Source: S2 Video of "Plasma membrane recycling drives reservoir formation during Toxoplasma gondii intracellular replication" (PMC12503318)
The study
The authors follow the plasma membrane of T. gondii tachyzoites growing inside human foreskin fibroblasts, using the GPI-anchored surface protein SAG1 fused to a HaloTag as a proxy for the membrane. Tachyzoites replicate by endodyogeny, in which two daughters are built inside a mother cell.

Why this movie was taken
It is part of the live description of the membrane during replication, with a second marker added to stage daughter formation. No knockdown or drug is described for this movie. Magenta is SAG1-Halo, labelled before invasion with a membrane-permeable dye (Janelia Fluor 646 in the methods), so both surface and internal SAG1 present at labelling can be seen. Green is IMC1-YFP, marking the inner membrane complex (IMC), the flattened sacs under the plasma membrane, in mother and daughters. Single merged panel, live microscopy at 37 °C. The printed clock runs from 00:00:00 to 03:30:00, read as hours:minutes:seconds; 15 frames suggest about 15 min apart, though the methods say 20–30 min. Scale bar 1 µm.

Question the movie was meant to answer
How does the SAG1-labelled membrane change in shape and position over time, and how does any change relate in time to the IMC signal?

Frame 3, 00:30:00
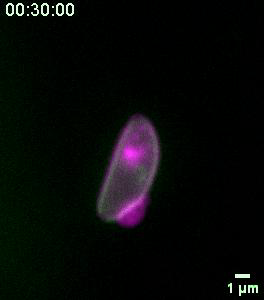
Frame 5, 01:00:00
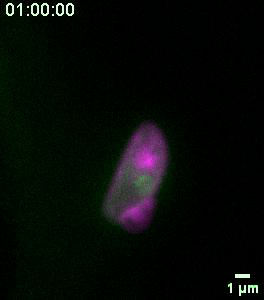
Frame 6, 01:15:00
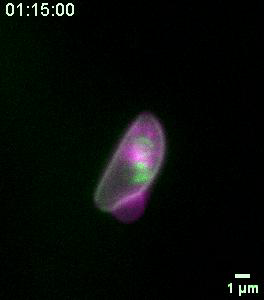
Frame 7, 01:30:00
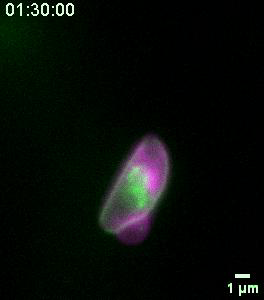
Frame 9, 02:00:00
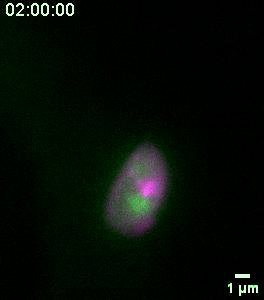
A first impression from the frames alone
The internal pool of old SAG1 grows as the sac declines. Frames show a compact internal pool at 00:30 that is broad and bright by 03:00-03:30, while the sac goes from bright to a small remnant. Label was added before invasion, so new synthesis should not explain the gain unless free dye remained. Established knowledge: SAG1 cycles between surface and internal compartments in intracellular tachyzoites. Inference: surface or reservoir membrane may be internalised into this store. No carrier is visible, so the link is only opposite timing.

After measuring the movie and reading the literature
Internal protein store widens late; sac link untested
In one dividing Toxoplasma parasite the outer membrane sac shrinks, and well afterwards the internal store of old surface protein looks wider and somewhat brighter, but the store had also been large at the start, a second parasite shows the opposite trend, and nothing here tests whether the sac fed the store.

The tests that would decide this come first: bleaching or photoconverting only the sac, and z-stacks. Neither can be run on this movie, which holds one parasite in one plane with one SAG1 colour.

Toxoplasma builds two daughters inside a mother. Here the mother carries a basal sac of SAG1-labelled membrane and a bright internal SAG1 store. The first reader proposed that the store grows as the sac declines.

The sac does decline: 16-28 thousand counts outside the IMC outline in frames 1-7, 7.7 thousand at frame 8, almost none from frame 9.

The store changes differently. It is broad in frame 1, compact in frame 3, and bar-shaped above the buds in frames 13-15. A background ring that follows its shape gives frame 15 as 1.34-1.42 times frame 1 and about 1.7 times frame 3. That measure recovered planted gains, and it overturns my earlier fixed-disc result, which clipped the late pool. Yet frame 12 is only 0.89-0.92 of frame 1, and frames 1-12 show no significant trend. Thus the store steps up about an hour after most of the sac has gone. Sac and store are inversely related over all 15 frames (rho about -0.6), which counts against my reading, but not significantly without the last three. Frames 13 and 15 are nearly the same state.

How much of the step is material? Mean signal per cell pixel rises by a third as the cell shortens in widefield. Dividing by cell mean leaves 1.02-1.08 times frame 1 at frame 15; dividing by cell total leaves 1.23-1.31. Projection and a modest gain cannot be separated. I favour rearrangement of an existing store as buds grow, with thickness and focus contributing (60%), over real surface uptake (30%). Both are inference.

The rise did not repeat in the one other movie opened: in S1, deep internal signal falls from 110 to 210 min, with saturation, possible bleaching and some reservoir edge in the mask.

The general biology is published. The source and Koreny 2023 show surface SAG1 entering internal vesicles and passing to daughters. Fig 7C shows stills of this movie and reports the reservoir, not the store. The authors favour expansion of the mother surface as the reservoir's role.

What remains is narrow: in one of one cell, a late widening and modest brightening of an old SAG1 store after sac loss. Growth from frame 3 is partly a choice of starting frame; transfer is untested.

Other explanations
1) Real uptake of surface SAG1, from any surface region, into the store (about 30%). For: adaptive-ring gain and inverse relation to the sac; surface-labelled SAG1 reaches internal vesicles of intracellular parasites; 44% of Endo-SAG1 vesicles also carry Int-SAG1. Against: most Int-SAG1 vesicles (71%) carry Int-SAG1 only (read from S4 Fig A); pool net at frame 12 is 0.89-0.92 of frame 1 although the sac was nearly gone by frame 9; opposite trend in S1; vesicular Int-SAG1 falls to 58% by stage 2, a different stage and population. Untested: no carrier, no marker.
2) Specifically sac membrane goes to the store (about 5%). Needs sac-only labelling; cannot be run. Against: delay of about an hour between sac loss and pool step. The sac may flatten into the mother surface instead: rim signal rises 67.5 -> 90.5 (also confounded by focus), and the authors favour membrane expansion.
3) New SAG1 labelled by residual dye (about 5%). Three washes and overnight growth before imaging argue against it; not tested in this movie.

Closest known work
Nearest: PMC12503318 (opened; source): same movie, SAG1 recycling between surface and internal vesicles, transient reservoir; does not measure the internal pool through one live division. PMC10105704 (opened, passages): surface-labelled SAG1-Halo found in internal vesicles in 98.3% of vacuoles and recycled to daughters; K13 loss leaves extra surface membrane; no time course of sac versus store. PMC6611640 (opened, passages): SAG1 uptake in extracellular parasites. PMC4134349 (opened, passages): maternal IMC recycled into daughters after emergence, via an endosome-like compartment; different membrane. PMC9947163 (search abstract only): micropore nutrient uptake. Left as new: only a late widening and modest brightening of the store in one cell, cause untested.

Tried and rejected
Fixed-threshold area: rises, but follows whole-cell brightening. Fixed-disc local background: no rise, clipped the late pool, withdrawn. Cell-wide backgrounds: modest rise, weak spike recovery. Adaptive ring: rises at frames 13-15, spike recovered, kept. Normalising by cell mean removes the gain from frame 1, by total does not; neither is a depth test. Duplicate frames: none identical. S1 segmentation failed in frames 4-11, first pool tracker missed frames, depth-gated measure falls.

